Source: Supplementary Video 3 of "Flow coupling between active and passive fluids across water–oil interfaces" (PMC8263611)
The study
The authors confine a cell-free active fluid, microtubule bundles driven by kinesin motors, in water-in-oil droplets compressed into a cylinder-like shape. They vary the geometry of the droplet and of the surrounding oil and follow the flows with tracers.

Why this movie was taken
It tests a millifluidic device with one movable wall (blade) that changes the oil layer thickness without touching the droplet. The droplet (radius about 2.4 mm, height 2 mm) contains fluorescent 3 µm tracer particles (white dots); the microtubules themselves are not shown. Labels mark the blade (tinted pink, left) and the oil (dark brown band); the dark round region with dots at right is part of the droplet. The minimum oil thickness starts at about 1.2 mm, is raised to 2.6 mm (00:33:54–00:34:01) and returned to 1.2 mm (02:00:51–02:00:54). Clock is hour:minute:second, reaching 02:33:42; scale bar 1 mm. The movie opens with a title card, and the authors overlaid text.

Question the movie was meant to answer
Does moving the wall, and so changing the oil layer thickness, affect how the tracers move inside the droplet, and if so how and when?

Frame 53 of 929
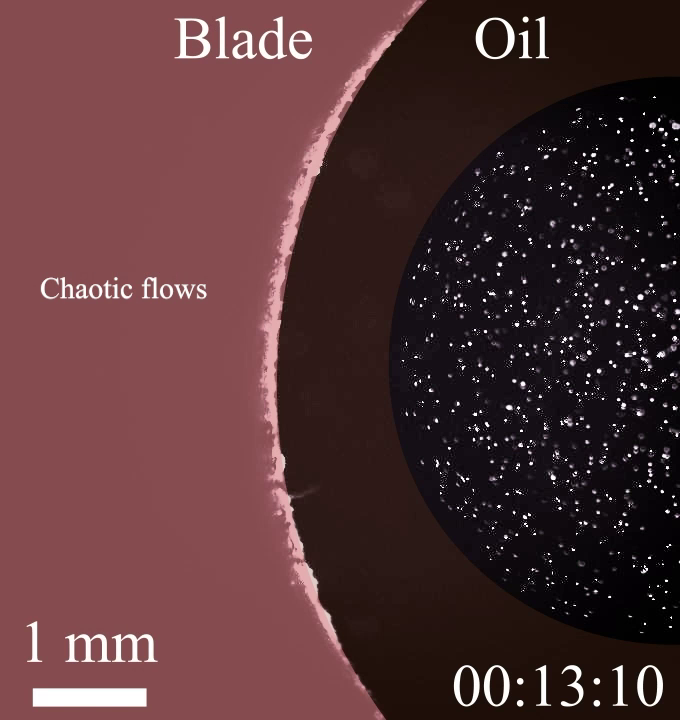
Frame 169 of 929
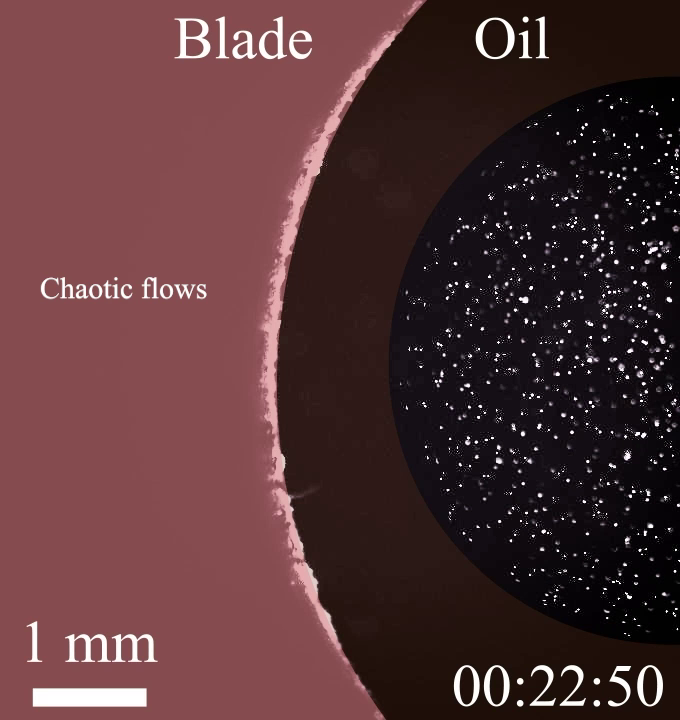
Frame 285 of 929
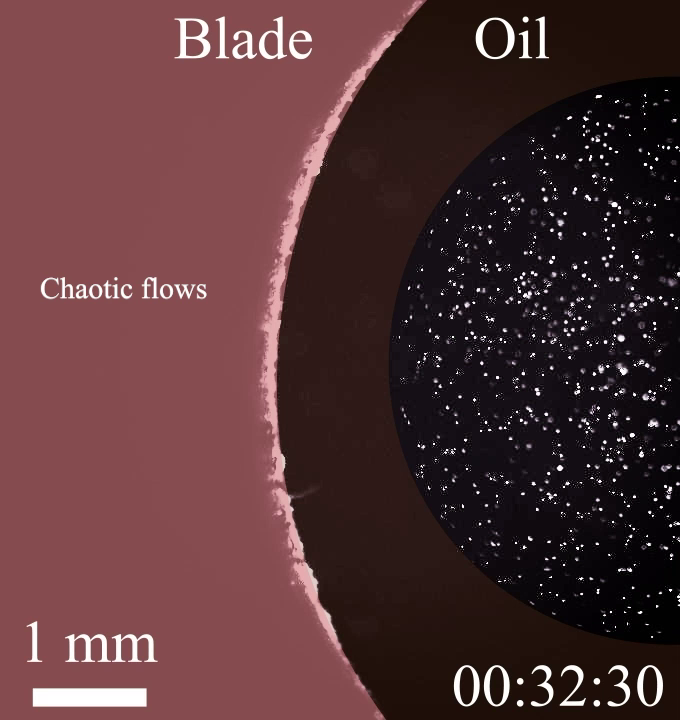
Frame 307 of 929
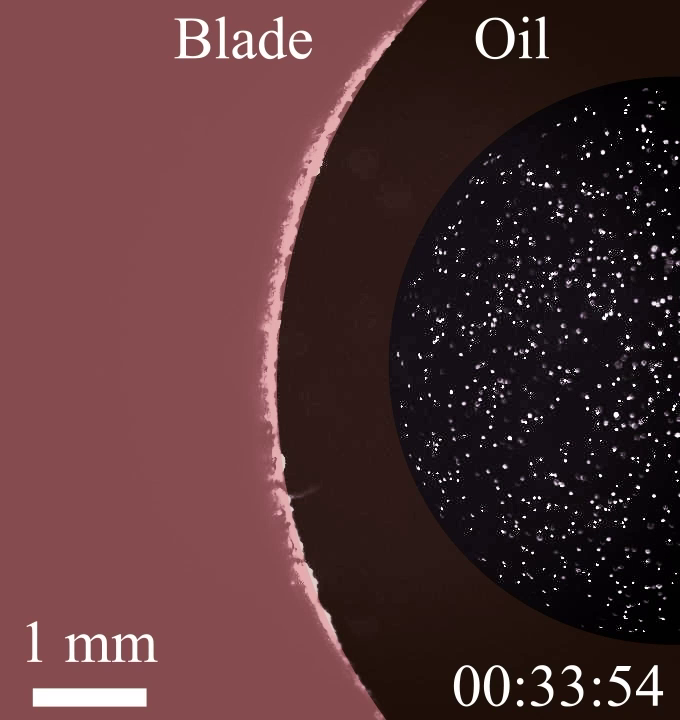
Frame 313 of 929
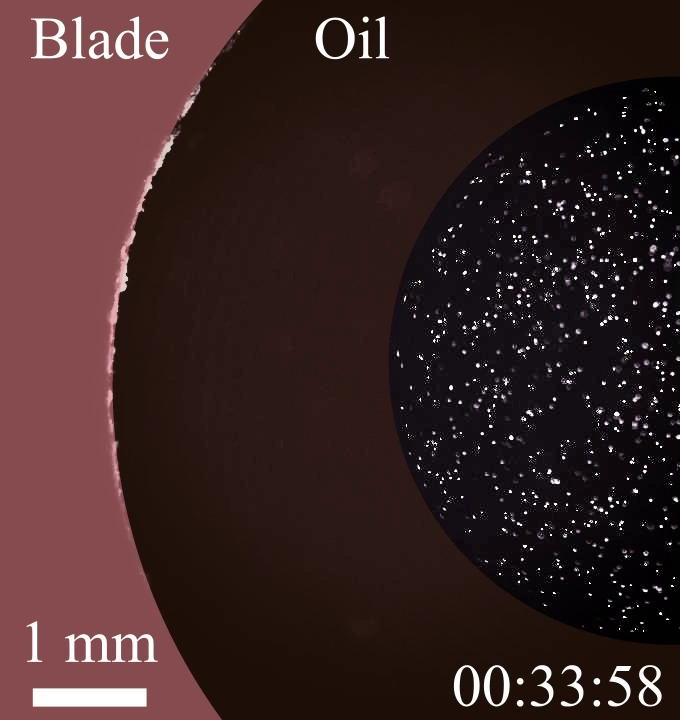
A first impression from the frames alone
Thick oil may prolong a circulating state the droplet already visits, not create it. Behind thin oil the minute-averaged rotation score was not simply zero. It swung from about +0.4 near 00:17:30 to about -0.3 near 00:20:30, and reached -0.4 to -0.5 just before the wall moved, each swing lasting minutes. Single minutes behind thick oil later in the movie (about +0.25 to +0.6) overlap these swings in size. What clearly separates the two states is persistence of sign: every measurable thick-oil minute was anticlockwise, while thin oil averaged near zero. Inference: microtubule-bundle stresses may line up by chance in either state, and low oil drag may lower the rate at which the alignment is lost or reverses. That differs from an on/off switch between chaos and circulation and predicts lifetimes that lengthen with oil thickness.

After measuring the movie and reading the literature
Thin-oil rotation swings resemble ordinary chaotic-flow fluctuations
Behind thin oil this droplet's flow leans one way and then the other for minutes at a time, which the authors already plotted; the one lean under way when the oil was thickened faded instead of lasting longer.

The decisive test of this idea could not be run. It needs hours of whole-droplet recording at several oil thicknesses; this movie shows half of one droplet, in short clips, with one wall opening.

The droplet holds an active fluid that flows chaotically or circulates as one body, depending on the oil around it. The first reader noticed that behind thin oil the rotation score leaned one way and then the other for minutes, and proposed that thick oil only prolongs a rotation the droplet already visits.

The leans are real. Tracers cannot be matched by ordinary correlation at 10 s spacing, so I measured displacements statistically. Thin oil averaged -0.02, yet reached +0.36 at 00:17 and -0.40 at 00:32, with minute noise near 0.04. Frames 1 s apart at the wall move give -0.31. Thick oil was anticlockwise in 21 of 21 measured minutes. Overlap in size is limited: 4 of 21 baseline thin minutes reached the weakest thick minute.

The interpretation is not supported. The one wall opening came during a clockwise lean, which faded to about -0.07 in the second minute; the authors' curve then grows the other way over half an hour. Baseline scores form one group around zero. In Video S2's thin droplet, half-views swing to -0.45 and +0.41 while the whole stays within -0.20 and +0.27, so a half-view enlarges swings. The source's mean score is also non-monotonic in thickness, with circulation at 0.34 mm and weaker at 9.6 mm.

Several results go against my reading of ordinary fluctuation. The final thin clip was clockwise in 7 of 7 minutes. All visible sectors were clockwise at 00:31-00:34. Video S4's tall chaotic droplet swung as a whole, from -0.38 to +0.35. The thin score remembers longer than local flow unless a drift is removed, and my random-signal comparison (14-25% of records) borrows its spread from the same record. The baseline also falls in the first 35 min, when even a thick-oil droplet fluctuates in Fig. 1d, so start-up is a live rival.

The swings themselves are already plotted in Fig. 8c, and the text says thin-oil scores fluctuate. The nearest other paper I opened, on bacterial vortex reversals, concerns a different system and control. What would be new is only the lifetime reading, and it stays untested. I score it low: real swings, known from the source, most likely ordinary fluctuation.

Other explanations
A. Thick oil lengthens the lifetime of a pre-existing rotating state (the reader's idea): about 12%. For: minutes-long thin runs including 7 of 7 clockwise at the end; 21 of 21 thick minutes one sign; after re-thinning 3 of 3 measured minutes stay anticlockwise at +0.18 to +0.29. Against: the one episode present at opening was not prolonged; single central baseline peak; in the source's whole-droplet trace the thin droplet stays within about -0.22 to +0.21 and the thick one above about 0.36 after 1.05 h (by eye), close to the reader's own refutation test; the time-averaged score is non-monotonic, about 0.46 at 0.34 mm, 0.06 at 1.1 mm, 0.53 at 2.6 mm, 0.31 at 9.6 mm, although mean score is not lifetime.

B. Start-up or ageing: about 20%. The baseline lies in the first 35 min, when even the thick droplet of Fig. 1d swings between about -0.22 and +0.28 and overlaps the thin one. This could produce the drift and part of the later build-up. Against: large thin swings also occur after 2.4 h in Fig. 8c. Not separable with one droplet.

C. Measurement noise: under 3%. Minute noise 0.04, shuffling gives p<0.001 for the baseline maximum, and 1 s frames give the same sign at the wall move.

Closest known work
PMC8263611 (source, opened; nearest): the same swings are in Fig. 8c and similar ones in Fig. 1d. Left as new: only the proposal to read them as lifetimes, which is untested.
PMC11929451 (opened, passages): bacteria in wells of growing radius go from persistent vortex to periodic reversals to turbulence. Same: sign persistence as the key quantity. Differs: polar bacteria, well radius rather than oil as control; it says nematic systems modulate without reversing.
PMC12708656 (abstract only): simulated bistability and hysteresis between laminar and chaotic active nematics; unbounded, no droplet or oil.
PMC8452819, PMC10133263 (abstracts only): microtubule circulation in a simulated trap and in small droplets; no oil-thickness control in the abstract openings.

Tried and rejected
Window PIV at 10 s spacing: at chance, discarded. A value of -0.21 after the wall opened used too few background pairs; with the pooled background it is -0.15 then -0.07. Sector values with unstable denominators (last sector of 2:27-2:33; small inner bins) were not used. The Mann-Whitney p treats correlated minutes as independent and is not relied on. The random-process test takes its spread from the undetrended record, so it cannot be combined with the shorter detrended memory. The fast-forward clips (100 s steps) cannot be measured. Frame 763 is out of clock order (02:00:52, blade back); pairs touching it were not used. PIV averaging can raise scores, so S2 and S4 values are not directly comparable with S3.

